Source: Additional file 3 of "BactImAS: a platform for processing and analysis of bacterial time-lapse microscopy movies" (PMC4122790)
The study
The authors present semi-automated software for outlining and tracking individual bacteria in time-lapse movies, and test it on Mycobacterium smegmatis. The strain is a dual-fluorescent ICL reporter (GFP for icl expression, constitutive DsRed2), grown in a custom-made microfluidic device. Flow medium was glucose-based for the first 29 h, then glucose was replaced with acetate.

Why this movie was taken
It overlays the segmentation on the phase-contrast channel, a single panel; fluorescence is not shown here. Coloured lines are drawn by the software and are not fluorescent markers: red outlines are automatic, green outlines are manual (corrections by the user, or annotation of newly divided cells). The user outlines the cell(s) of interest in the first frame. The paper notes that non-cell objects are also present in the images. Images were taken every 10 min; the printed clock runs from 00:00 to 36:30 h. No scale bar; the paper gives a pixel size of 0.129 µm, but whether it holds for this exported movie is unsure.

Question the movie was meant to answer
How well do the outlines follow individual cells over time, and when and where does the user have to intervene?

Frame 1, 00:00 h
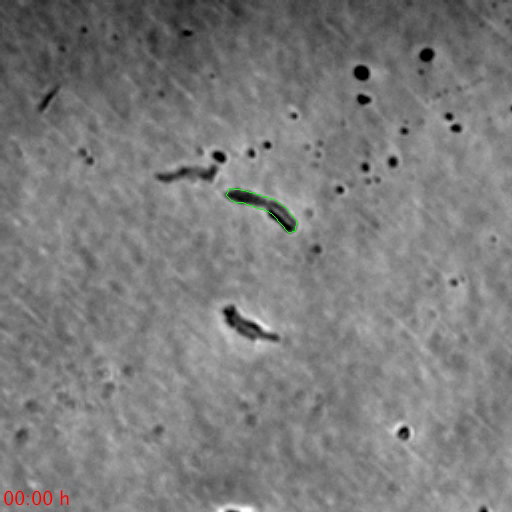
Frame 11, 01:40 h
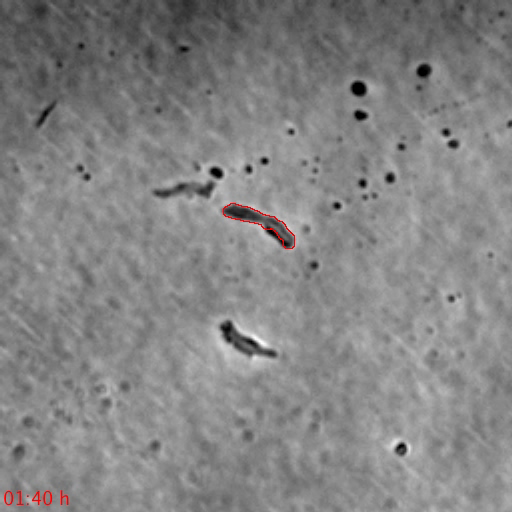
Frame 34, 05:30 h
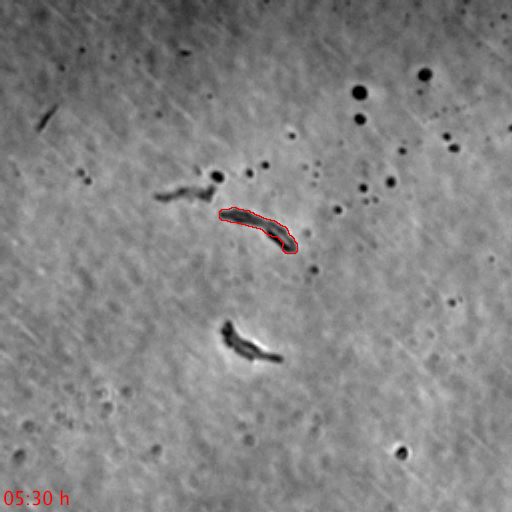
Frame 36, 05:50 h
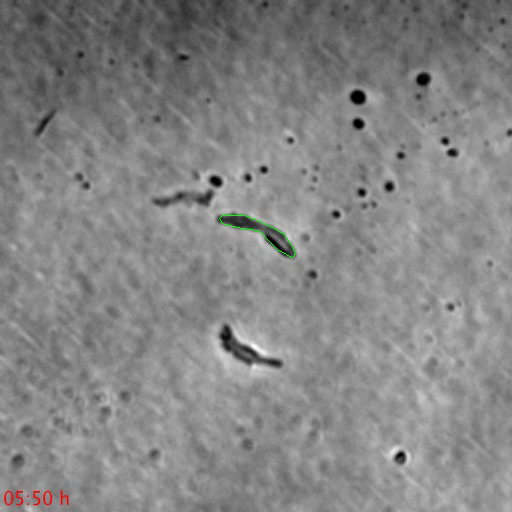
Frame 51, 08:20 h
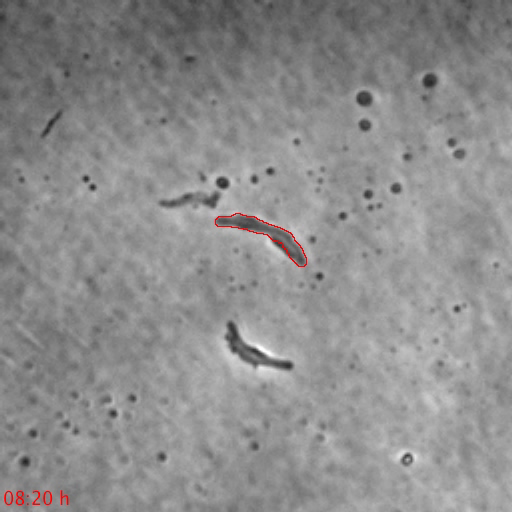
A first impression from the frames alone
The lower clump grows for about eleven hours, then stays arrested for more than twenty-five hours although probably still metabolically active. Frames: the clump and its thin projecting tips lengthen by about a quarter up to roughly 11:00, then its outline hardly changes to the end, in the same field as a doubling colony. Earlier notes on the companion recording report more than a threefold rise in its constitutive DsRed between about 07:00 and 22:50, with no clear GFP response to acetate. Inference: some cells resumed growth from lag, then entered a non-growing state that still made, or matured, fluorescent protein. Growth followed by arrest is stranger than never growing. Accumulation of DsRed without dilution matches the arrested pair in the colony, but slow DsRed maturation, injury or one dying member are possible.

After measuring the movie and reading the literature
Stalled bacterial clump keeps brightening, fate unknown
In one field of view, one small clump of mycobacteria beside a dividing colony lengthened at both ends for about 12 hours, stopped, and kept gaining red fluorescence until about 20 hours before dimming; whether it then rested or died was not tested.

What cannot be decided comes first. There is one clump in one field, no viability dye, no regrowth test and no bleaching control, so its state after about 22 h is open.

The clump is alive enough at the start to grow. With frames registered on inert droplets, its middle stays put while both ends advance, by 0.84 and 0.90 um; length rises from 4.06 to a maximum of 5.87 um. Extension is fastest at 4-8 h, 95% complete by 12.5 h and near zero at 14-20 h. DsRed shows the same lengthening, so focus is an unlikely cause. Growth followed by arrest is confirmed, 1 of 1 clump.

The brightening has a plain explanation. Clump and colony both lose DsRed for six hours and start regaining it at 7-9 h. From 9 to 18 h the clump gains 6.5-7.6 units per pixel per hour and the dividing colony 4.4-6.1. Ordinary protein production without dilution by growth is sufficient. Total DsRed rises 2.8-fold from 7 to 22 h, a lower bound because of saturation. Slow maturation can add to this and cannot be excluded.

'Arrested but probably still active for more than twenty-five hours' goes beyond the data. Net gain almost stops at 18-21 h and turns negative, and the clump shows no acetate response while colony GFP rises about sevenfold. The outline is not constant either: thresholded area drops by about a fifth and centreline depth falls at both ends, starting hours before acetate, with droplets and a rod steady.

I first read this as dying. Several of my own measurements speak against certainty. The late DsRed loss is no faster than the early loss, when the cells were viable enough to grow, so bleaching may suffice. A second measure finds no phase loss at the left tip. A growing colony tip's phase depth also swings. One arrested colony object loses phase depth while its DsRed doubles. Decline and a lasting low-activity state both remain possible.

Fig. 2 visibly contains the bright, GFP-dark clump, without comment in the text I saw. Fig. 5A very probably plots the arrested colony pair. Bright non-growing cells beside growing ones are known in C. glutamicum, and the dilution principle is established in mycobacteria. What remains new is the timing in one drug-free clump: a modest new case of a known kind, with its cause untested.

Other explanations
1. Focus or tilt gives false lengthening. Against: phase and DsRed agree, 2 of 2 ends extend, body fixed. Likelihood 0.05.
2. End fading is local defocus or tilt. Against: stable droplets and rod, unchanged left-tip DsRed width. For: left tip unchanged by the second phase measure, right-tip phase widths unusable, body correlation down to 0.92, and phase depth of a growing colony tip also swings. Likelihood 0.3.
3. Slow DsRed maturation without new synthesis. For: hours-long lag is plausible (established knowledge). Against: a steady rise from 9 to 18 h, about 6 h past arrest. Not separable without a translation block. Likelihood 0.2 as main cause.
4. Display rescaling. Against: noise 4.6-6.3 and colony level 49-53 AU at 7-22 h steady. Likelihood 0.03.
5. Lasting active, dormant-like state (first reader). For: gain after arrest; later loss no faster than the early loss. Against: no net gain after 21 h and no GFP response. Likelihood 0.25.
6. Injury at loading, then aborted outgrowth. For: irregular shape at frame 1. Untested; likelihood about 0.5 as upstream cause, compatible with any of the late fates.

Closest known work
NEAREST OPENED: PMC4625966 (passages). In C. glutamicum microcolonies, non-growing, metabolically active cells are brighter than growing siblings. Same: bright arrested cells beside growing ones. Differs: calcein turnover reads activity directly; arrest follows starvation. Left as new here: only the timing in one drug-free M. smegmatis clump (outgrowth, arrest by 12.5 h, gain to about 20 h).

PMC5589797 (opened, passages): intact, fluorescent, PI-negative M. smegmatis that do not regrow after isoniazid. Differs: drug, and a dye test.
PMC5042079 (opened, passages): mycobacterial fluorescence dilution; chloramphenicol-treated non-replicating cells keep fluorescent protein. Same dilution logic; differs: flow cytometry.
PMC8291646 (abstract only): slow-folding DsRed42 marks slowly dividing bacteria.
PMC8433163 (opened): M. smegmatis device; one passage returned, not about this.
Manina et al. 2015: seen only as a citation in PMC5042079, not opened; a lead.

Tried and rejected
- Focus or tilt as cause of early lengthening: rejected.
- Acetate as trigger of the fading: onset is earlier, but much of the right end's loss overlaps the switch, so a contribution is open.
- Whole-field focus drift: not seen in droplets and rod; the lower-right particle did fluctuate (102-134), without a trend.
- Display gain change: rejected.
- Death as a firm conclusion: withdrawn after weighing early DsRed loss, the second left-tip measure, and the colony object that lost phase depth while gaining DsRed.
- Clump-body GFP rise (19 to 24), beginning about 27-29 h and absent at the ends: too small and too early to call induction, but not explained.
- Per-rod tracing: not possible, rods overlap.
- Thresholded clump area grows with brightness through blur (420 to 731 px), so per-area rates are approximate.

